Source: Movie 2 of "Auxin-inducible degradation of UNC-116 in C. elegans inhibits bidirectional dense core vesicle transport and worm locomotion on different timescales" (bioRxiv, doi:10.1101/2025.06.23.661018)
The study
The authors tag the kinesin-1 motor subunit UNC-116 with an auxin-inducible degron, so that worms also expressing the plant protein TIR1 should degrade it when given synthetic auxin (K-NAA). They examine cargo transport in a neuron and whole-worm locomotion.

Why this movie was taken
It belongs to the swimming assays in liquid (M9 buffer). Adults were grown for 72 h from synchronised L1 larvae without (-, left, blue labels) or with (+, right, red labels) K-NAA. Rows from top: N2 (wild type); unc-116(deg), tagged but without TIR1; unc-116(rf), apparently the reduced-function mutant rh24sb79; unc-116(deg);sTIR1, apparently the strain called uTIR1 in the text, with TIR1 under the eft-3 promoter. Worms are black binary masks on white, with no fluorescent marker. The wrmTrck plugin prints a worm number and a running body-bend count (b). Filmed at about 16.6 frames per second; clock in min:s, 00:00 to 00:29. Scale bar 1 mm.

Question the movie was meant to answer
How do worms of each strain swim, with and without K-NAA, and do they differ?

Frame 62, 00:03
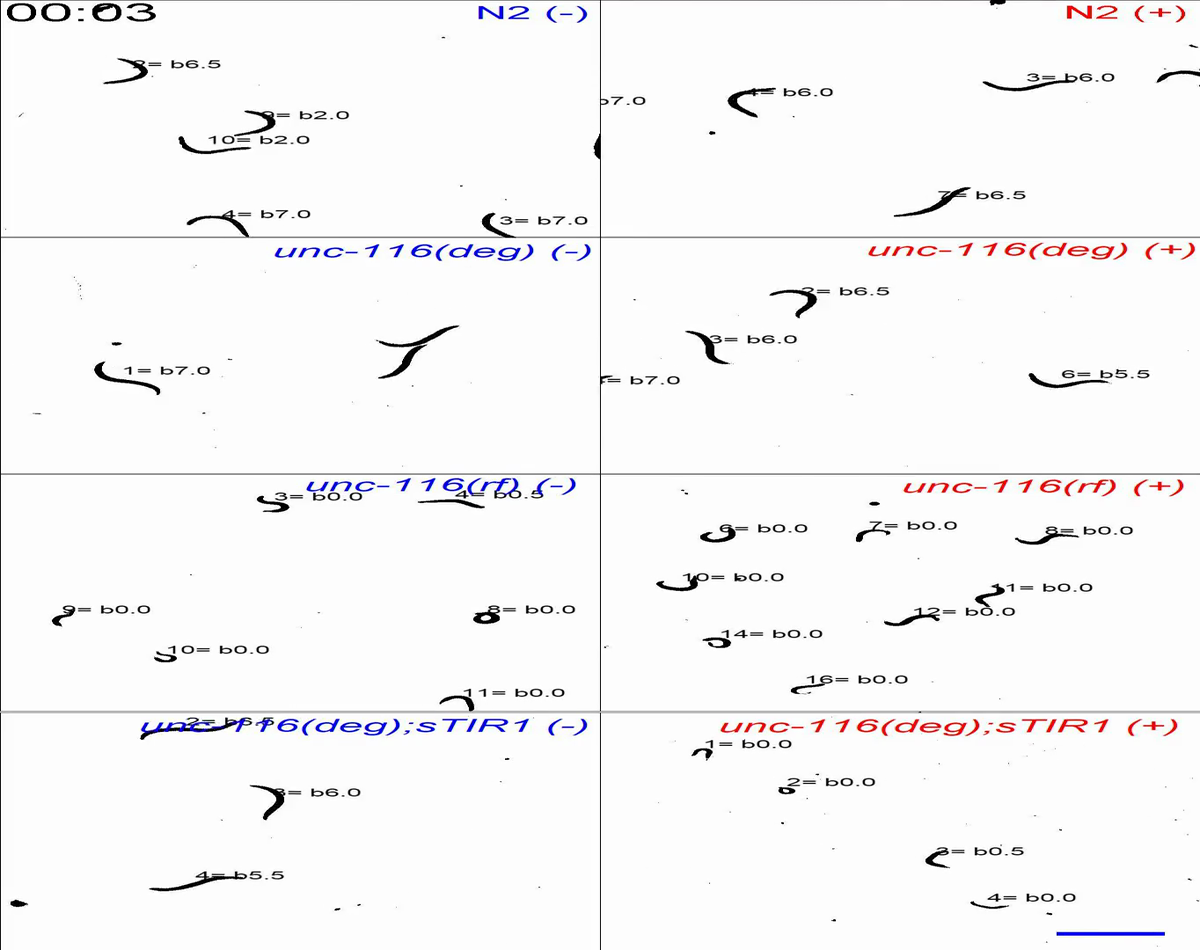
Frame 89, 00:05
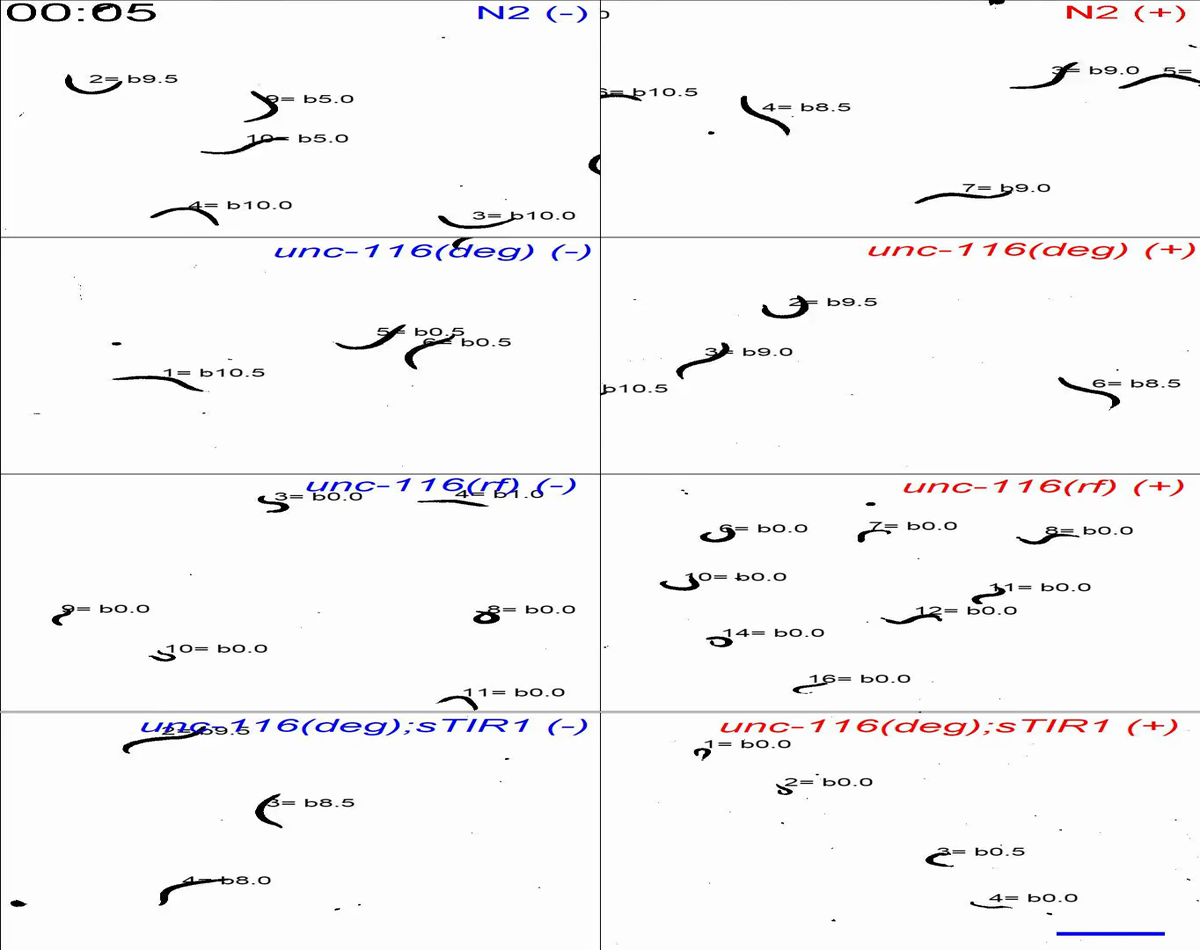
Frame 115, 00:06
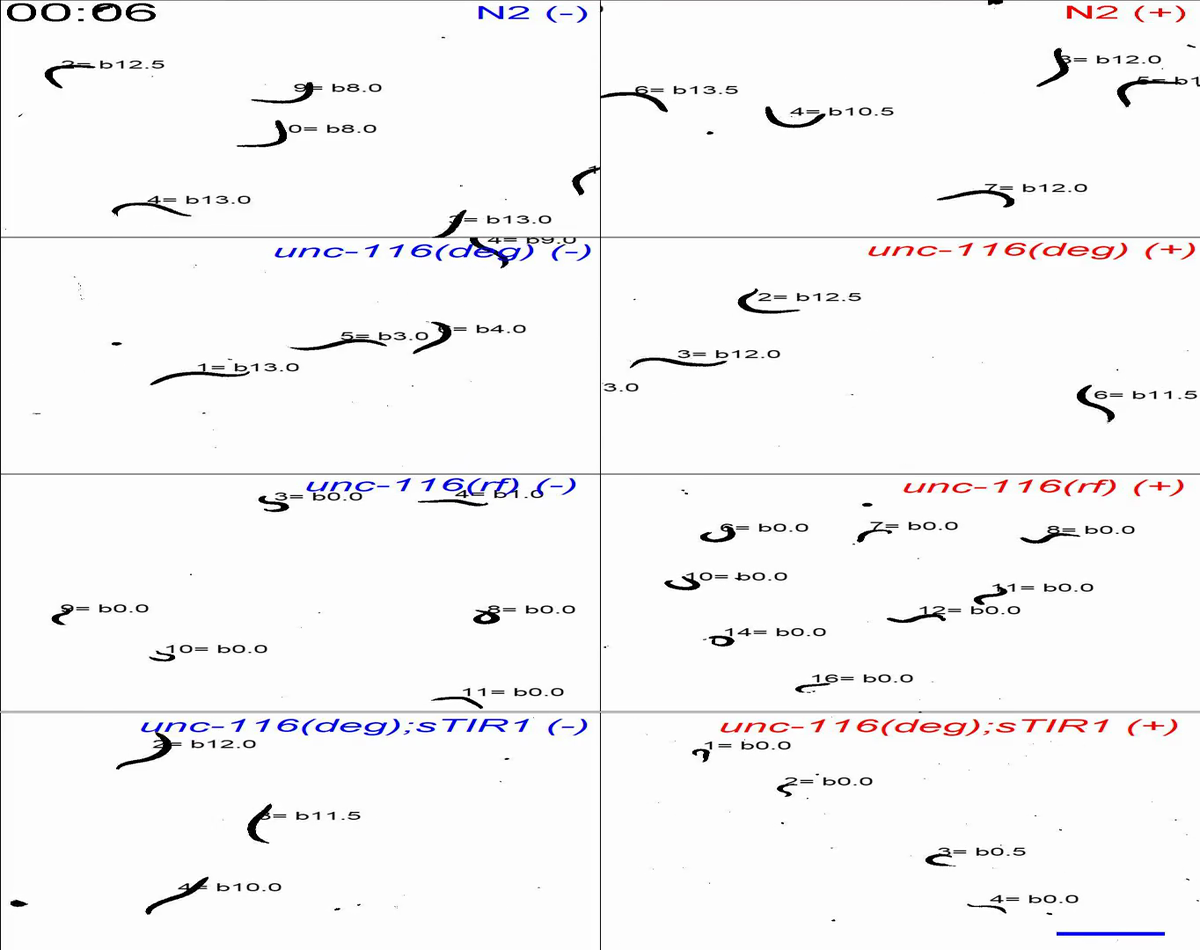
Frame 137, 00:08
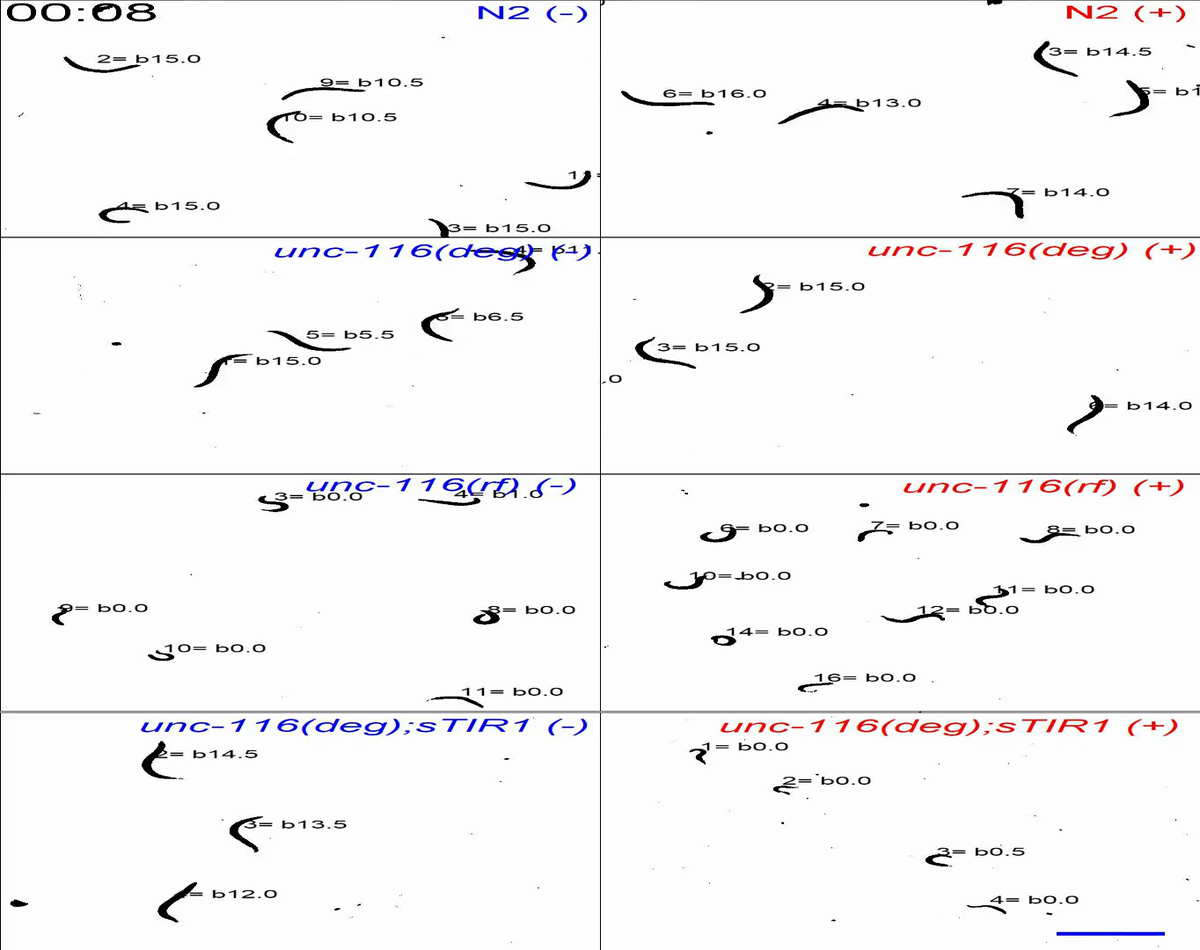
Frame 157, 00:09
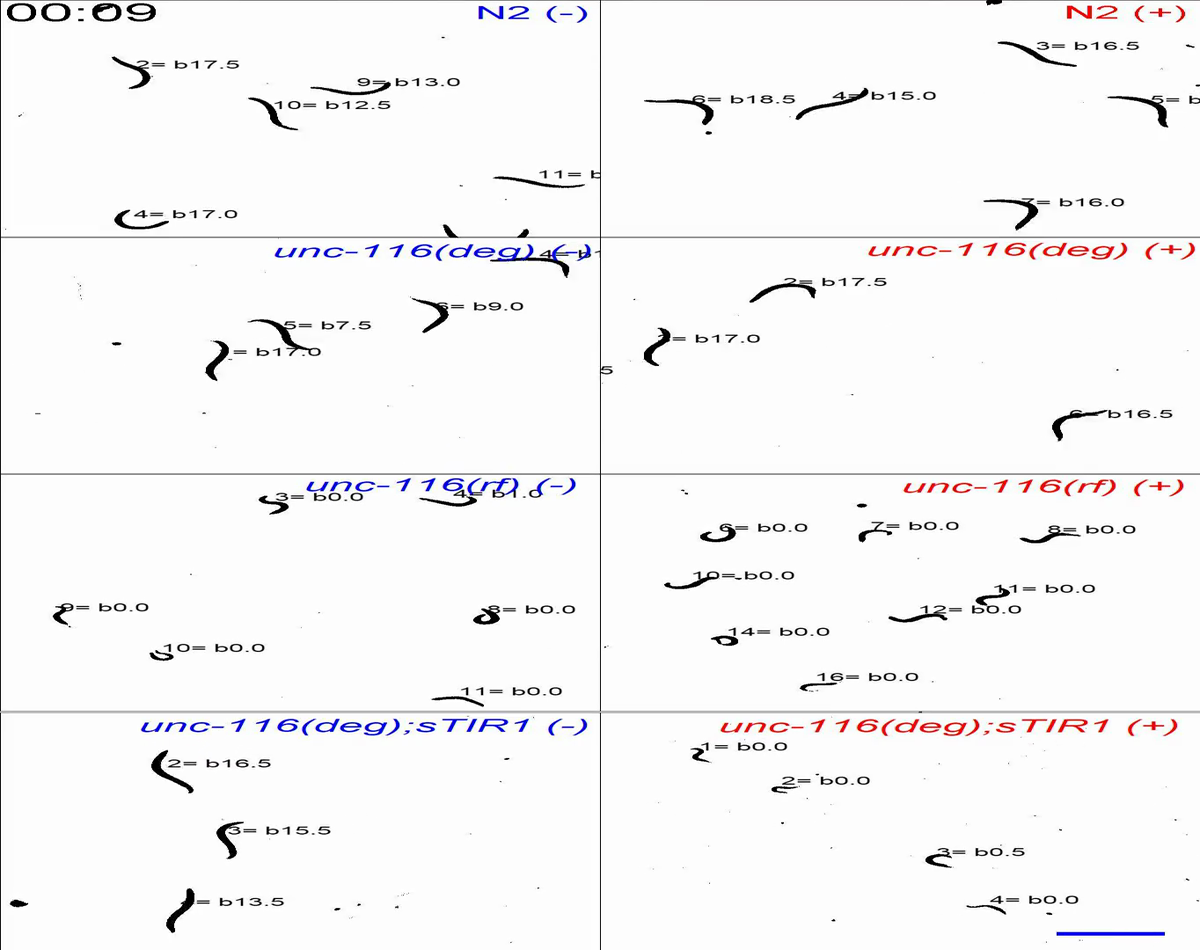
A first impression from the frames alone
A kinesin-1-depleted worm still alternates sides, at about 12 s per cycle instead of about half a second. Seen: the worm rings to one side (about 3 s), hooks to the other (8-9 s), returns (about 13 s), reverses again (18-20 s), goes back (about 23 s) and rings once more (about 28 s). S-shaped handovers occur between the bends, while wrmTrck credits only 0.5. Established: healthy worms in liquid beat near 2 Hz, and even crawling is much faster than this, so it is not simply a swim-to-crawl gait change. Inference: the alternating pattern survives kinesin-1 loss and its timing is what fails, perhaps through weak cross-inhibition, poor synaptic supply or slow muscle. One worm and about two cycles is thin evidence.

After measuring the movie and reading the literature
One kinesin-depleted worm still bends slowly, alternately
One of four worms grown without most of its kinesin-1 motor, scored as making only half a swimming stroke in 30 seconds, in fact moved its bend from one side to the other about five times (roughly 11 seconds per full cycle over only two cycles), while none of its three neighbours repeated such a cycle.

A swimming nematode throws its body from side to side as bends run along it. Untreated worms here do so well over once a second; those grown in auxin to destroy kinesin-1 are scored as almost still. The first reader noticed that one, worm 2, kept changing sides very slowly.

That is there, in 1 of 4 depleted worms. With the printed digit masked and a midline fitted, mid-body changes side at about 1, 6, 11, 18 and 22 s and then holds one bend to the end. The autocorrelation repeats at 10.3-11.3 s, nearer 11 s than 12. In 3 of the last 4 changes the new bend travels along the body; the one near 18 s does not. The ring at 3-5 s could hide a swap of ends, and one coarse fit swapped them; every-frame tracking forwards and backwards agrees that the 8-9 s hook is on the opposite side. The same fit on one untreated worm gives 1.6 Hz. The counter gave worm 2 only 0.5, but at about 18-fold slowing this leaves the paper's conclusion intact.

A rhythm is not shown. Half-cycles were 5.0, 4.8, 7.3 and 3.4 s, then more than 8 s. Random side changes reach the autocorrelation peak in 4.8% of simulations, and peak and trough in 2.3%, before allowing for choosing one worm of four. None of the three neighbours repeats a whole-body cycle: worm 1 makes one sweeping change and then coils, worm 3 changes once and holds, worm 4 makes one change with weak local flickers. In Movie 4, worms depleted for 24 h change sides slowly and irregularly; five poor fits share no period. Long recordings and dead-worm controls are lacking. A nearby speck stays put by eye, but my automated drift test failed.

The cause is untested. Weak inhibition, poor synaptic supply, slow muscle and stunted growth (half control length) all remain possible. That alternation survives slowing is known from GABA-transmission mutants, and severe slowing after kinesin-1 loss is known. Wild-type crawling has a 0.17 Hz mode, so the reader's remark that crawling is much faster is overstated. Figures 5 and 7 plot bend counts and crawling speed; Figure 6 and the supplementary PDF were not opened. I read this as slow, active residual bending in one severely affected worm.

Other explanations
1. Irregular side changes that look periodic over two cycles: about 65-70%. For: half-cycles from 3.4 to more than 8 s; 0 of 3 neighbours repeats; a random-dwell null matched in mean reaches the autocorrelation peak in 4.8% and peak plus trough in 2.3% of 4,000 simulations, before allowing for picking one worm of four. Against: an AR(1) null gives 0.2-0.3%, a weak comparison.
2. Passive motion by flow: about 5-10%. Against: a dark speck beside the worm stays put in the frames viewed, neighbours change at other times, most bends travel. The automated speck-drift test failed (3 detections and 0) and no dead-worm control exists.
3. Artefact of digit overlap, squash or swapped ends: under 5% for the side changes. Against: forward and backward tracking agree; the S-shaped handovers are visible. For: one refit did swap ends.
4. Small size or developmental arrest rather than a timing defect of the circuit: cannot be excluded; worms are about half control length, and the Methods note smaller size after 72 h.
5. Slow crawling gait: unlikely, but wild-type forward crawling has a 0.17 Hz mode, only about twice this rate.

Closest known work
Nearest: PMC7986531 (opened). GABA-transmission mutants and acutely silenced animals swim and crawl at lower frequency; inhibition is not needed for dorsoventral alternation during slow undulation but is for fast. Same: alternation persists while rate falls. Differs: GABA genes, about 0.5 Hz during silencing. Left as new: only that 1 kinesin-1-depleted worm shows slow alternation near 0.09 Hz that its counter misses.
PMC11423817 (opened): unc-116(rf) body bends and crawling extremely low; counts, no posture in the passages read.
PMC13070256 (opened): published version of the source; counts only in the passages read.
PMC8560089 (abstract opening only): relaxation-oscillator model; background.

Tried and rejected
Early midline fits folded or hid a spur and gave false curvature; replaced by a bend-limited fit. A coarser refit at vertical scale 2.46 swapped the ends in the ring; forward and backward tracking settled it. I suspected the 8-9 s hook was the same side seen after rotation; rejected. One job ended with no output. Movie 4 fits unreliable. Speck-drift test failed. The unc-116(rf) swimming worms were not fitted. The positive control rests on one worm, with brief label-related fit errors near 2.6-3 s.

